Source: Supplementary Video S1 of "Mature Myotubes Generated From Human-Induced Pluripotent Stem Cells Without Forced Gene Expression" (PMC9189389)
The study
The authors isolate muscle stem cells derived from human induced pluripotent stem cells (hiPSCs), without introducing muscle transcription factor genes, differentiate them into myotubes in culture dishes, and test how mature these become in structure, gene expression and electrical properties.

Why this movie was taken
It shows living myotubes in the "m-condition". The stem cells are grown for 5 days, switched to differentiation medium, and at day 7 covered with a layer of concentrated Matrigel (extracellular matrix gel); the medium then contains Agrin. The video legend says day 28 of culture, but the main text cites the movie when describing day 14, so the age is not fully certain. Whether the cells came from the PAX7-Venus reporter line or from CD57-negative, CD82-positive sorting is not stated. It is a single transmitted-light view; no fluorescent marker is described and the pink colour is not a reporter. No clock or scale bar is visible in the frames supplied; frame interval and scale are not given.

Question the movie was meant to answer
What do the myotubes look like in this culture, and how, if at all, do they behave during the recording?

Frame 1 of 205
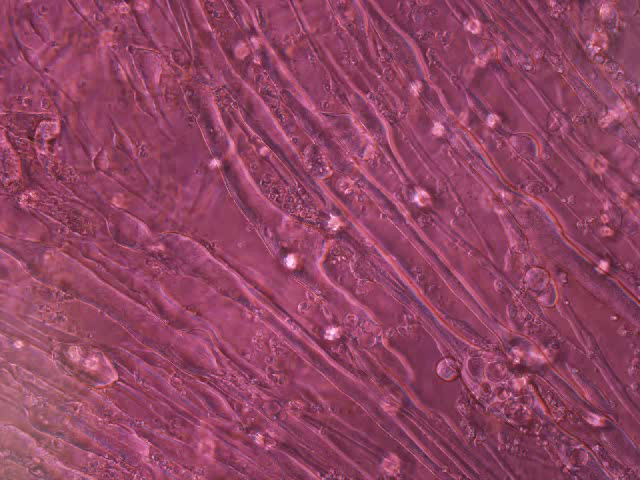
These human muscle progenitors have left the cell cycle and built a sheet of long myotubes, most of them lying roughly parallel along one diagonal. In skeletal muscle generally, myoblasts fuse, with Myomaker and Myomerger at their membranes, into multinucleated syncytia that assemble actin and myosin into sarcomeres. Depolarisation of the membrane then releases calcium from the sarcoplasmic reticulum, and the sarcomeres shorten. Cultured myotubes can do this without a nerve if their membranes fire spontaneously. The Matrigel overlay probably anchors the tubes against their own pulling, and Agrin, which nerves normally supply, clusters acetylcholine receptors through LRP4 and MuSK. The recording asks whether this machinery is connected well enough for the cells to move by themselves.

In this frame the myotubes are elongated, smooth-edged and mostly continuous across the field, some straight and others gently wavy, which fits attached cells, not a collapsing culture. Between them sit thinner spindle-shaped cells, probably unfused progenitors or fibroblast-like cells, along with granular, vacuolated patches and rounded bright bodies that are probably dying cells or remnants of detached ones. Refraction at cell edges makes the contrast, so nuclei, striations and receptors cannot be judged, and one still cannot show whether any tube is contracting.

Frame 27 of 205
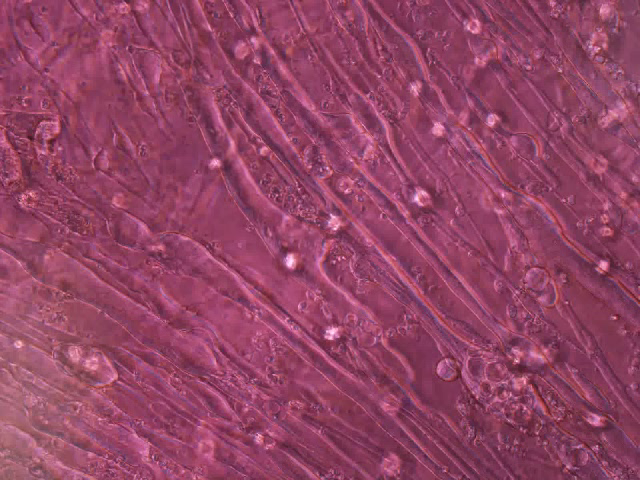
Two myotubes have already twitched without any stimulus described. By frame 10 a wide tube with a humped edge, lying across the clear gap from the broad curving tube, flattens its hump while its pointed end is drawn toward it. A wavy tube farther across the sheet, with a bright body on its margin, shifts slightly at the same time. Both are back at rest by frame 20. Drawing an end toward the middle is what shortening does, and it is harder to explain by passive drag.

In skeletal muscle generally, an action potential releases stored calcium, troponin and tropomyosin uncover actin, and the sarcomeres shorten until SERCA pumps clear the calcium. These two tubes therefore probably have that chain connected, though voltage and calcium are not measured. Most of the sheet stays still, which could mean tubes between discharges or tubes too immature to contract. At frame 27 the upper wall of the broad curving tube just begins to shift.

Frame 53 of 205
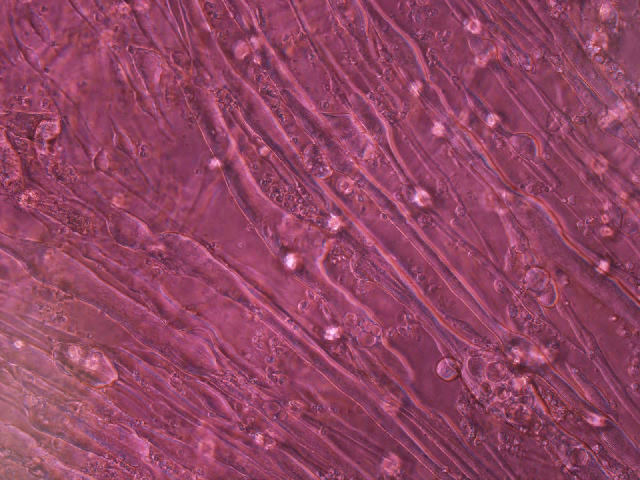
The myotubes are twitching one by one, each at its own time. The broad curving tube contracts fully by frame 28: its bend flattens, its upper wall moves toward the granular patch and its lower end draws up. It rests again at frame 30 and has contracted again by frame 50. Between these, the far wavy tube twitches near frame 30 and the humped tube near frame 48; the far wavy tube moves once more at frame 53, while the broad tube is still shortened.

A curved tube held at both ends straightens when its own sarcomeres raise tension, so the broad tube is probably pulling for itself. The tubes do not fire together, as expected if each syncytium has its own membrane, since skeletal muscle generally loses most gap-junction coupling as it matures. Each tube returns to rest, which argues against a sustained rise in calcium and contracture. The central tube of the bundle, beyond the broad one, has not moved.

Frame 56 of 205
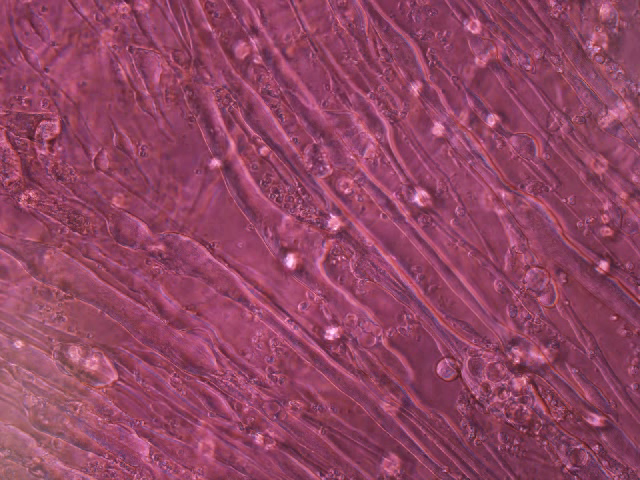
The central myotube now makes its first visible contraction. It runs through the middle of the bundle, just beyond the broad curving tube. From frame 54 to 55 its wall swings sideways, its outline softens, the thin strand to its neighbour fades, and the adjoining fold is pulled with it. The tube is still displaced at frame 56. Its stretch farther along the bundle moves in the same event, so much of the cell is activated together.

Such an abrupt movement along so much of one tube fits a propagated action potential releasing calcium from the store along its length, though neither is measured. Meanwhile the broad tube is relaxing from the contraction it showed at frame 53. Its earlier twitch at frame 28 left the central tube still, so a pull from the broad tube does not readily explain this movement. Both have probably fired, a few frames apart, through their own membranes.

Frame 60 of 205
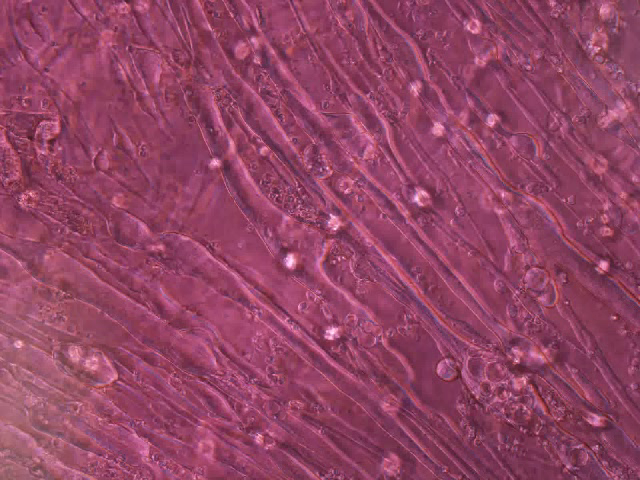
The central myotube relaxes, so its movement was a brief twitch and not the start of a contracture. Its wall moves back over frames 57 to 59, the strand to its neighbour sharpens, and the fold beside it recovers; by frame 60 the resting shape is restored. The broad curving tube also finishes relaxing over these frames. The humped and far wavy tubes stay at rest.

In skeletal muscle generally, such recovery follows when the membrane repolarises, calcium release stops and SERCA pumps return calcium to the store. Tropomyosin then covers actin again, and titin and the tube's attachments help restore its length. Calcium is not measured here, but full return suggests that both tubes can clear it. Compression holds and smears shapes for up to about three frames, so the speed of relaxation cannot be read. One cycle of the central tube cannot show whether its firing is rhythmic.

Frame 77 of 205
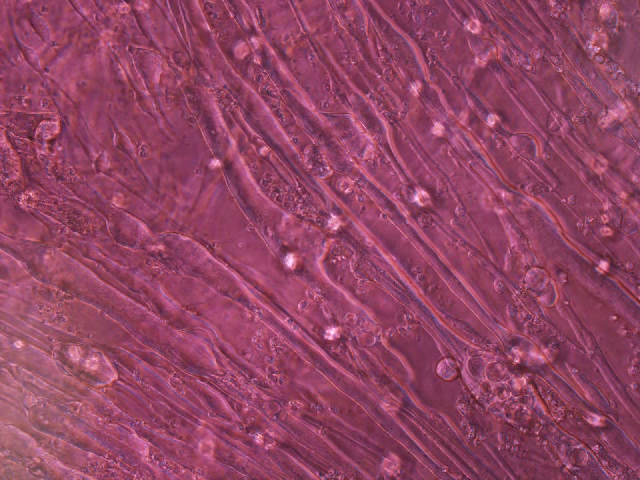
The broad curving myotube contracts for a third time. Its upper wall begins to shift at frame 76 and by frame 77 has moved toward the granular patch, while its lower end and the tuft beyond it draw up toward the upper end. The central tube does not move: its wall, strand and fold keep their resting positions. The two tubes therefore fire separately, and this pull does not visibly displace the neighbour.

The broad tube's onsets now fall near frames 27, 50 and 76, fairly evenly spaced. That fits a membrane that drifts back to threshold after each discharge, as in hiPSC-derived myotubes recorded elsewhere, some of which fire repetitively without stimulation (PMC4672046). Voltage is not measured here. The far wavy tube twitches near frame 73, again slightly ahead of the broad tube and about 20 frames after its last. The humped tube stays at rest, so there is no common beat.

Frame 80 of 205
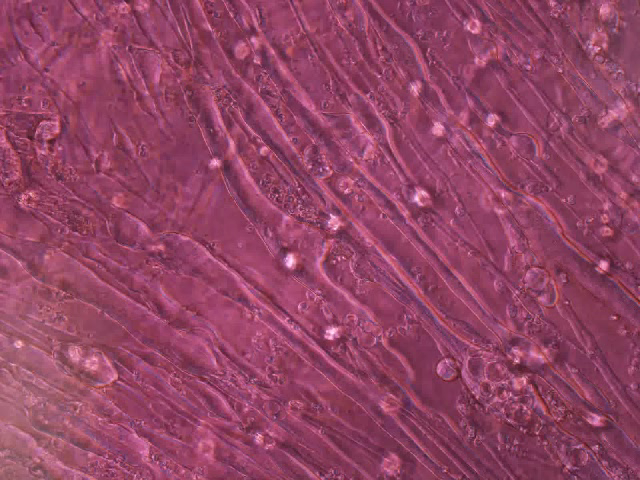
The broad curving myotube relaxes, so its third contraction is also a brief twitch. Its upper wall moves back through frames 78 and 79, its lower end settles, and at frame 80 it has regained its bend and margin. The central tube has stayed at rest throughout, with its strand straight and its fold undisturbed, and the humped and far wavy tubes are quiet.

The same tube has now shortened to a similar extent three times and recovered each time. Similar size from one twitch to the next is what an all-or-none action potential would give, with calcium release switched on fully or not at all and SERCA refilling the store between discharges, though neither is measured. Return to the same bend also suggests that attachments to the matrix and neighbours hold against the load. Movement confined to one tube favours its own firing over a pull by the central one.

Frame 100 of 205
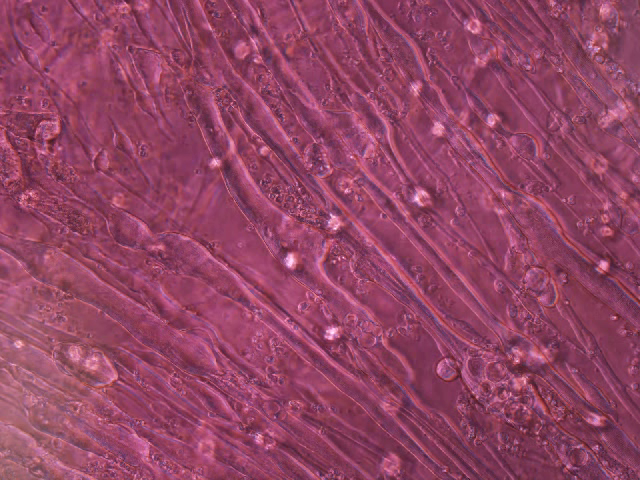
Three different myotubes fire in turn. The humped tube contracts at frame 90, the far wavy tube near frame 94, and at frame 100 the central tube makes its second contraction: its wall swings sideways, the strand fades and the fold is dragged with it. The broad curving tube stays still while the central tube is at its fullest displacement, so no coupling between them is visible in this direction either.

Each tube seems to keep its own interval. The far wavy tube has moved about every 21 frames, the humped tube about every 40, and the central tube now 46 frames after its first twitch. Separate intervals fit separate membranes, each drifting to threshold at a rate set by its own leak and pacemaking currents, though voltage is not measured. Differences in maturity or size could set those rates. The sameness of the central tube's two displacements fits all-or-none excitation.

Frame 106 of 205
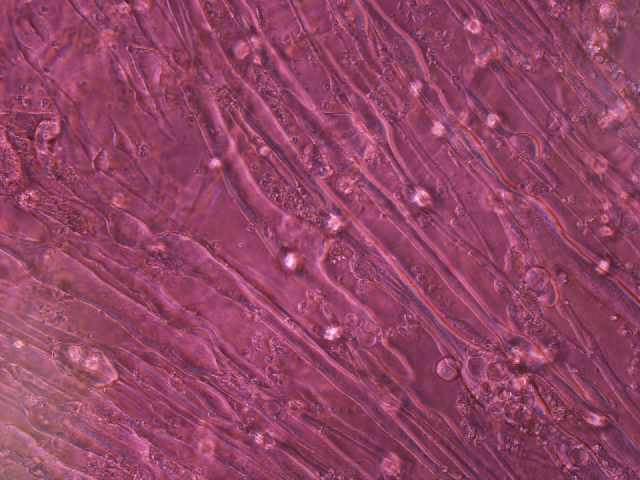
The central myotube relaxes as the broad one begins its next twitch. The central tube's wall and strand start back at about frame 104 and are close to rest by frame 106, and the fold regains most of its earlier form. At frame 106 the upper wall of the broad curving tube has already started to move toward the granular patch. The two therefore follow each other by a few frames, in the opposite order to the pair near frames 50 and 54.

A change of order argues against one tube regularly triggering the other; two independent rhythms would drift past each other in this way. The central tube has now returned to much the same shape twice, so calcium clearance and its attachments are probably keeping pace with the load, though neither calcium nor force is measured. Frames 101 to 103 merely repeat the contracted picture through compression, so the length of the contraction is uncertain.

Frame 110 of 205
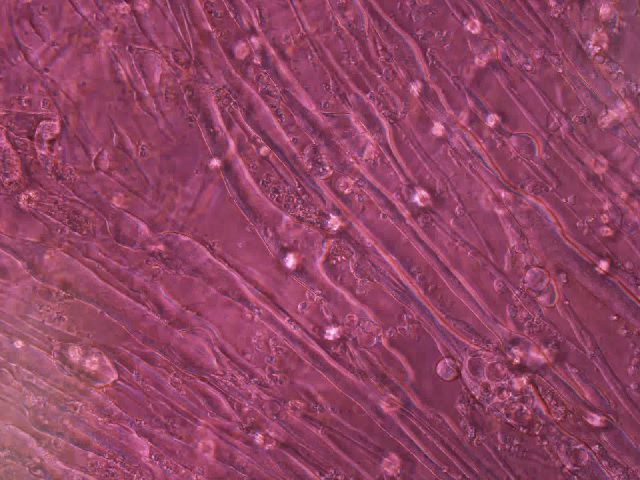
The broad curving myotube completes its fourth twitch while the central tube settles to rest. At frame 107 the broad tube's bend is flattened and its lower end drawn up; it eases back through 108 and 109 and is at rest by frame 110. The central strand is straight and its fold is back in place, apart from a last slight settling.

The broad tube's onsets now lie near frames 27, 50, 76 and 106, an interval of roughly 23 to 30 frames. In skeletal muscle generally, sodium channels recover from inactivation within milliseconds, so refractoriness alone is unlikely to set pauses of many frames. More probably the membrane drifts slowly back to threshold, though voltage is not measured. The far wavy tube is due near frame 115 if its shorter interval holds, and the central tube not for several tens of frames, so its present quiet needs no special explanation.

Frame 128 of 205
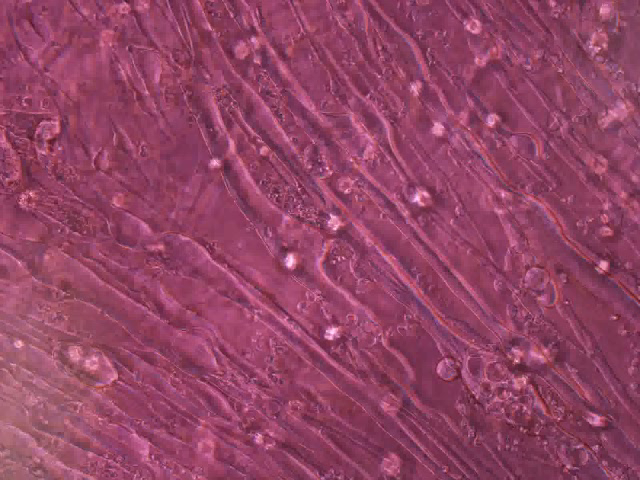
Three myotubes twitch while the central and broad ones rest. The far wavy tube moves at frame 114, on its usual spacing. At about frame 125 the narrow tube at the other end of the central tube's strand shifts sideways along its length, its first movement of its own, and remains displaced at frame 128. The humped tube contracts at frames 127-128, as the narrow neighbour's displacement persists.

The narrow tube had been still apart from being tugged near the strand when the central tube contracted. Its movement here runs far beyond the strand and the central tube does not twitch, so it is probably firing for itself. One event in so many frames shows that an apparently quiet tube can still contract and may simply reach threshold rarely; its sarcomeres need not be immature. The central tube's last two twitches were 46 frames apart, so its rest since frame 100 is no missed beat.

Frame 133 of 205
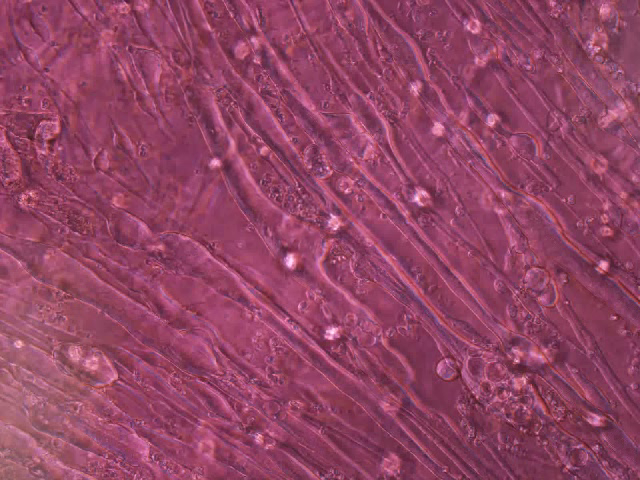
The humped tube and the narrow neighbour relax, and the broad curving tube starts its fifth twitch. Both earlier movers are back in their resting shapes by frame 130, so these too were brief contractions. At frame 133 the broad tube's upper wall and margin begin to shift toward the granular patch, while the central tube's strand and fold stay still.

The broad tube's onsets now lie near frames 27, 50, 76, 106 and 133. Such a repeatable interval, with the same direction of movement, is hard to explain by focus or compression, and the central tube's stillness rules it out as the visible source of the pull. It fits a slow pacemaker-like drift of this tube's own membrane potential, although voltage is not recorded. The central tube has rested for about 33 frames since its second onset, still within its one measured interval of 46, so its silence implies no loss of contractility.

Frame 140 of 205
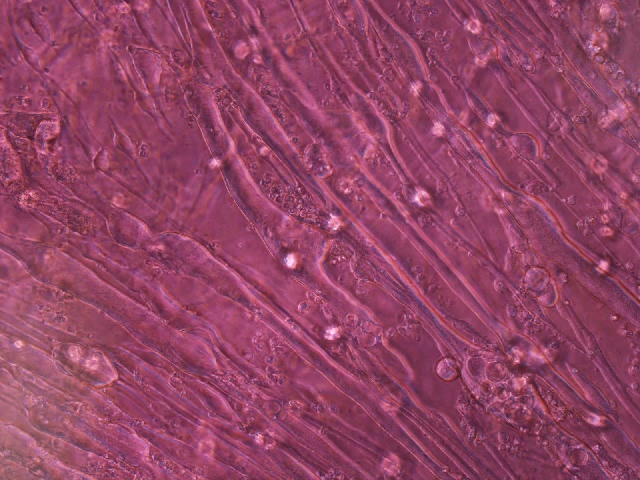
The broad curving and far wavy tubes twitch together at frame 134, and the central tube contracts for a third time at frame 140. The broad tube's bend flattens and its lower end draws up, as before, and it is at rest again by about frame 139; the far wavy tube recovers sooner. The central tube then swings sideways, its strand almost disappears and the fold is dragged with it, while the broad tube lies still.

The coincidence at 134 probably means only that two unequal rhythms happened to meet, because these two tubes have fired apart in most earlier cycles. The central tube's interval is now 40 frames after one of 46, so its firing is slow and only roughly regular. In cultured muscle generally, channel noise and drifting resting potentials make threshold crossings vary in this way. The tube's unchanged pattern of movement argues against fatigue or a failing store, though calcium is not measured.

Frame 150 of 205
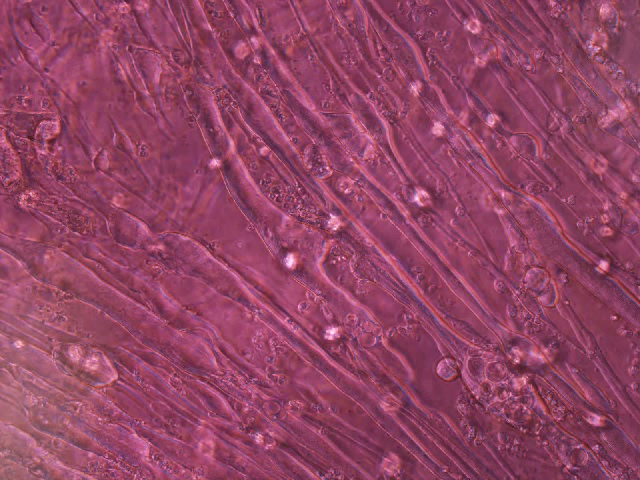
The central myotube relaxes after its third contraction. It reaches its fullest displacement at frame 143, then its wall and strand move back; the strand is straight again by about frame 147 and the tube is at rest by frame 150. The fold follows it in both directions, so it is mechanically attached, while the broad curving tube stays still.

Three twitches of almost the same size suggest that each is a complete, all-or-none response, and that the calcium store is full again before the next. In skeletal muscle generally, SERCA pumps refill the store after ryanodine receptors close, and cross-bridges must detach before elastic attachments restore length. Whether relaxation here is slower than contraction cannot be told, because compression freezes frames 141 and 142 and smears the return. No tube tears loose or stays shortened, so the matrix and the overlying gel are probably holding them, although force is not measured.

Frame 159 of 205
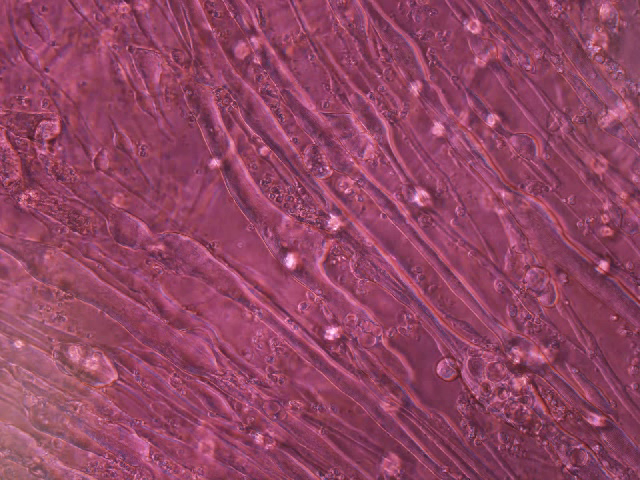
The far wavy myotube twitches at frame 157 and is nearly back by 159. Its thick wavy edge and the tissue at its narrower end shift together, whereas the bright body on its margin moves little. The displacement is much smaller than in the central or broad tube, which explains why this wide tube is easily taken for a quiet one. The central, broad and humped tubes rest throughout.

This tube has moved near frames 10, 30, 53, 73, 94, 114, 134 and now 157, the shortest and steadiest interval in the sheet, about 21 frames. Its membrane probably returns to threshold fastest, though voltage is not measured. Small movement need not mean little force: a wide tube may be anchored along more of its length or lie under a stiffer part of the gel, and fewer or poorly aligned sarcomeres would look the same. Striations cannot be judged from the grain along it.

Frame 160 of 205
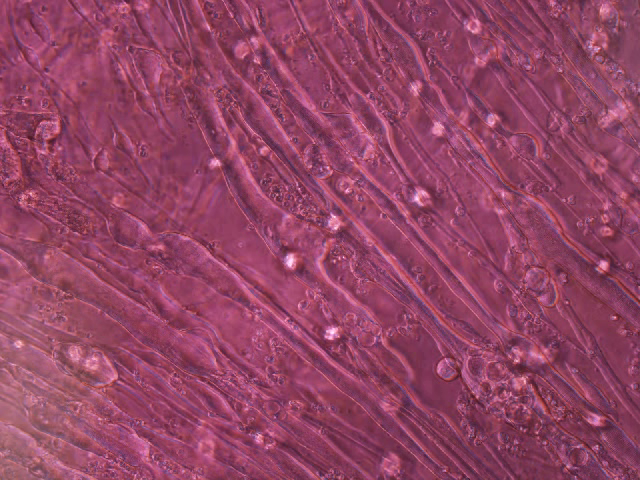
The broad curving myotube contracts for a sixth time. Between frames 159 and 160 its upper wall moves toward the granular patch, its bend flattens and its lower end is drawn up, the same pattern as in its earlier twitches. The margin and the granules on its flank soften because they move. The attached bright bodies shift less than the wall, as expected if they rest partly on the surroundings.

The central tube is at rest, with its strand straight, so it is not doing the pulling. The onset comes 27 frames after the one near frame 133, matching this tube's own interval and not the central tube's. At least two neighbouring syncytia, a short distance apart, therefore keep separate time. In skeletal muscle generally each fibre's membrane is insulated from the next, so an action potential in one need not excite its neighbour; voltage is not measured here.

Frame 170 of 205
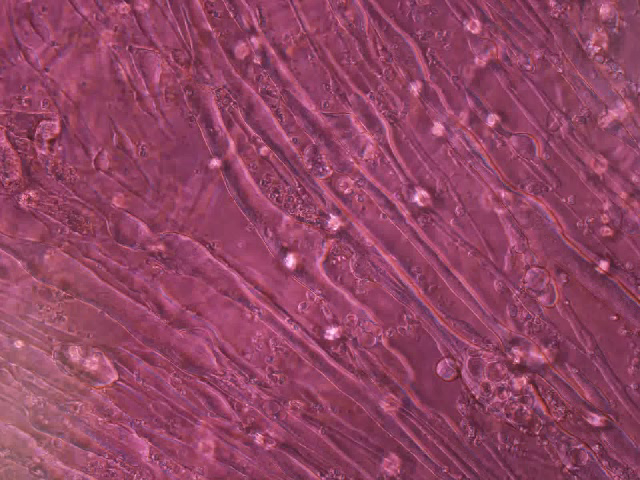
The broad curving tube finishes its sixth twitch while the humped tube makes one of its own. The broad tube is still shortened at frame 163, then regains its bend and margin and is at rest by about frame 167. At frame 163 the humped tube flattens its hump and draws in its pointed end, recovering by frame 170. The central tube does not move.

The humped tube last fired near frame 127, at a moment when the broad tube was quiet, so their meeting here is probably chance, not coupling. Its intervals, about 37, 43, 37 and 36 frames, are nearly as steady as those of the far wavy tube but much longer. Several tubes with steady but different intervals favour a slow intrinsic drive in each membrane over purely random threshold crossings. A diffusible signal or a disturbance of the dish would move them together. Neither voltage nor calcium is recorded.

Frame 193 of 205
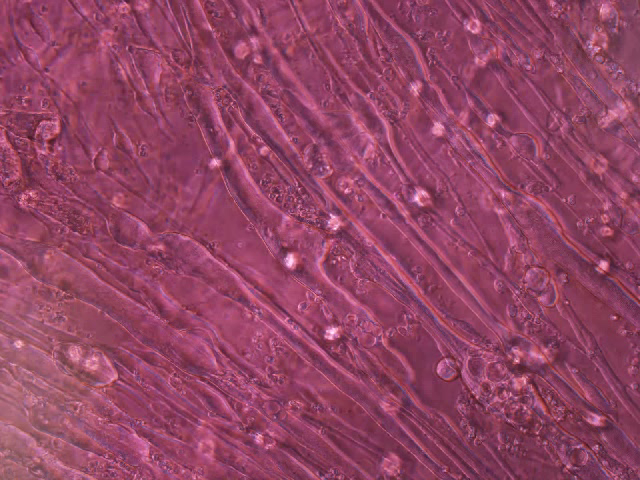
The central myotube contracts for a fourth time after its longest rest. The strand to its neighbour is straight through frame 192; at frame 193 it has almost faded, the wall has swung sideways and the fold is pulled with it. Earlier in this stretch only the far wavy tube moves clearly, near frame 176, again about 20 frames after its last twitch. The broad curving and humped tubes are still at frame 193.

This onset comes 53 frames after the third, following intervals of 46 and 40, so the tube is slow and variable but shows no clear trend with so few gaps. The steady far wavy tube speaks against general slowing, for instance from the dish cooling outside the incubator, because that would be expected to lengthen every tube's interval. The variation more likely lies within this tube, in its membrane's drift to threshold, though voltage is not measured.

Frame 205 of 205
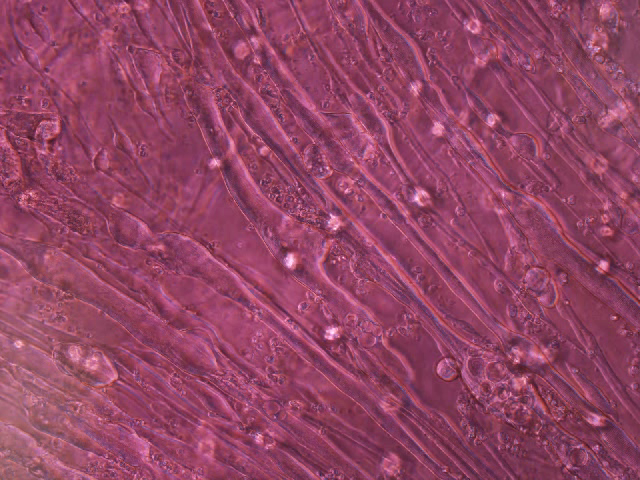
Four myotubes twitch in quick succession before the recording ends at rest. The central tube reaches full displacement at frames 194-195 and the broad curving tube contracts with it, its seventh twitch. The humped tube follows at 197-198 and the far wavy tube at 198-199. Strand, bends and hump are close to their resting form by about frame 200 and stay there.

This cluster is probably unequal rhythms falling together by chance, because the same tubes have mostly fired apart and in no fixed order. A weak mechanical or chemical nudge between neighbours cannot be excluded. The broad tube's last interval, about 34 frames, is its longest, while the far wavy tube keeps close to its own.

Over the whole movie these myotubes stay attached and several contract repeatedly and reversibly with no stimulus described. That fits spontaneous excitation coupled to calcium release and sarcomere shortening, each syncytium keeping its own time, although voltage and calcium are not measured.

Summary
These human muscle progenitors have become long, mostly parallel myotubes that stay attached beneath the gel, and several contract repeatedly with no stimulus described. In skeletal muscle generally, depolarisation releases calcium from the sarcoplasmic reticulum, sarcomeres shorten, and SERCA pumps then restore rest. Four tubes twitch throughout, each at its own interval. The far wavy tube moves ten times, about every 21 frames; the broad curving tube seven times, near frames 27, 50, 76, 106, 133, 160 and 194; the humped tube six times, near 10, 47, 90, 127, 163 and 197; and the central tube four times, near 54, 100, 140 and 193. A narrow neighbour twitches once, near frame 125. Each tube repeats nearly the same displacement and returns to the same shape, without contracture or detachment. This fits spontaneous, all-or-none excitation with working calcium release and clearance, but voltage, calcium and force are not measured. Compression limits timing to about three frames, so the speeds of shortening and relaxation cannot be compared.

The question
The movie shows living, elongated, roughly aligned myotubes that twitch spontaneously, with spindle-shaped cells and probable dying cells between them (frame 1). Compare the broad tube at frames 26 and 28, the central tube at 99 and 100, and the humped tube at 9 and 10. Bends flatten and ends draw inward, as expected of tubes shortening themselves. Contraction involves several tubes but is not synchronous across the sheet, and many tubes show no clear movement. Refraction contrast cannot show striations, nuclei or receptor clusters, so structural maturity is unresolved. With no comparison culture, the effects of Matrigel and Agrin cannot be judged.

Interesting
First, each tube keeps its own roughly steady interval, averaging about 21, 28, 37 and 46 frames. I am confident that the tubes are not locked together, because their order keeps changing. Each membrane probably has its own slow drift to threshold; hiPSC-derived myotubes elsewhere can fire repetitively by themselves (PMC4672046). Voltage imaging would test this, tetrodotoxin would show whether sodium spikes are needed, and curare would test acetylcholine signalling.

Second, the central tube does not move at the broad tube's twitch at frame 77, nor the broad tube at the central twitch at frame 100. Their near coincidences, as at 194, are therefore probably chance. Confidence is fairly high for mechanical independence, lower for electrical. Stimulating one tube while imaging calcium in both would decide.

Third, displacement is almost constant within a tube but differs between tubes, and one narrow tube fires only once. Firing rate and movement probably vary separately with excitability, sarcomere content and anchorage. Confidence is low on the cause. Electrical stimulation and caffeine with calcium imaging would separate tubes that rarely fire from those that cannot release calcium or shorten.

